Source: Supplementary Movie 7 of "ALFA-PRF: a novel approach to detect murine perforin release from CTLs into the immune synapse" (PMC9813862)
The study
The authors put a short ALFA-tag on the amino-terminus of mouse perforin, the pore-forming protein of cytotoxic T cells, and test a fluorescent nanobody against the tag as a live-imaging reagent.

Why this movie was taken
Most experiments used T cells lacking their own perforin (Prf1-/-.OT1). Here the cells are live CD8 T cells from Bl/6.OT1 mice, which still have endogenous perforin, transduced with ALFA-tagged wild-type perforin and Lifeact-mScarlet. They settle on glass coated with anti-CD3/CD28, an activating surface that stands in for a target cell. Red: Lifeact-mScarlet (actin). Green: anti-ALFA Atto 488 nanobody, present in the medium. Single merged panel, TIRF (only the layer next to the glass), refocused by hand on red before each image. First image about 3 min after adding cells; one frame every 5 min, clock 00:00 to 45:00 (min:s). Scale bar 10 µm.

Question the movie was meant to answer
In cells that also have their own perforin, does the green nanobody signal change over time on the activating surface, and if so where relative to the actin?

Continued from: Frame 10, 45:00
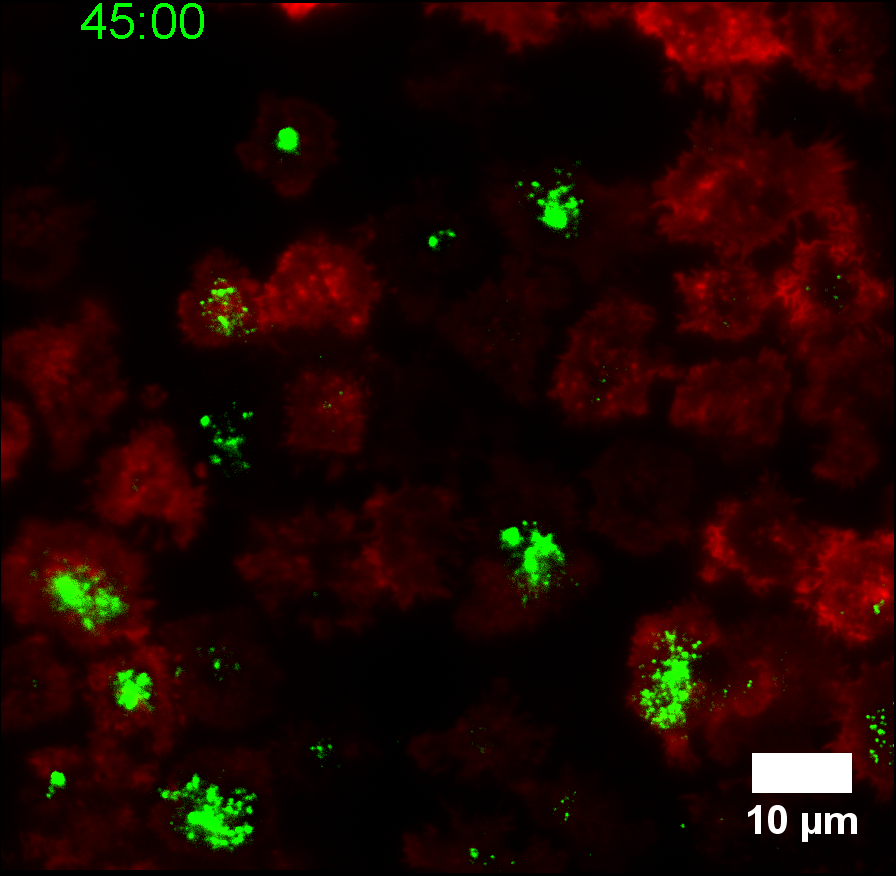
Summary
Cytotoxic T cells pressed against activating glass spread, reorganise cortical actin and, in general, fuse perforin-containing granules with the contact membrane. The medium-borne nanobody should report only tagged perforin that has become exposed. At 00:00 several cells had actin rings around open centres, but none showed nanobody signal. By 05:00 several had compact puncta inside the actin periphery, and by 10:00 more cells had joined, including new arrivals. Exposure then built up unevenly: the spiky cell's deposit more than tripled between 15:00 and 20:00, while many cells stayed negative or weak. About four-fifths of the final signal was present by 25:00. Later release was slower and came in bouts: one lobe of the bright cluster first became positive at 30:00, the brightest early cell's deposit nearly doubled at 35:00, and the lower-left cell was still gaining at 45:00. Most other large deposits persisted while actin kept remodelling. Staggered, repeated granule fusion followed by retention of exposed perforin probably explains this, but individual fusions were not resolved.

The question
Yes: nanobody signal rises from undetectable at 00:00 to multiple focal deposits by 10:00, grows strongly by 25:00 and then rises only slowly to 45:00. The movie answers this part clearly. It answers the location partly: nearly all deposits lie inside the actin periphery, often off-centre. In the isolated upper-left, the dim-ringed upper and, for most of the movie, the lower-left cells, they sit where Lifeact is roughly half to two-thirds as bright as around them. In the spiky cell, the bright cluster's lobe and the brightest early cell at 25:00–35:00 they overlap actin. Cleared actin is therefore not a reliable marker of exposure. Manual focusing, 5 min sampling and a display that clips bright and faint signal limit finer claims. There is no control in this movie, but in the study's companion movies empty-vector cells clear actin without gaining nanobody, and EGTA nearly abolishes the signal, which supports tagged, calcium-dependent exposure. Prf1-/- cells with tagged perforin show a similar rise, but different fields and unknown scaling mean this cannot show whether endogenous perforin alters the amount released.

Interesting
First, actin clearance and exposure are only loosely coupled. The bright cluster's lobe exposed perforin over ordinary actin at 30:00, yet the strongly ringed cell of 00:00 opened and refilled its centre repeatedly and never showed clear signal. In a companion movie at 5 s intervals, one cell opened its centre by about 95 s but built up nanobody puncta only from about 400–450 s, so clearings can come and go before release. Tagged-perforin content or granule readiness may also differ. I am fairly sure of the mismatch, not its cause. Imaging every second with a granule marker and a fusion reporter would test it.

Second, some deposits occur where Lifeact is barely visible. In the very dim cell beside the brightest early cell's upper-right neighbours, puncta rearrange and increase about fourfold by 45:00, which suggests a live, Lifeact-poor cell. A spot near the lower left grew between 05:00 and 10:00 outside any visible footprint, before an actin-positive cell reached it. Cytotoxic T cells can leave attack particles on an activating bilayer (PMC8873490), but growth outside a visible cell could equally mean an unseen cell or debris binding nanobody. A membrane dye and gentle cell removal would distinguish these.

Third, output varies greatly between cells: at 45:00 the three largest deposits hold about half of the signal. Some contain separate clusters, as in the mid-field and lower-left cells, where the second lay about 4.5 µm from the first. This suggests several release sites or movement of one site; I am moderately sure. Tracking centrosomes and granules while measuring total tagged perforin would test both.

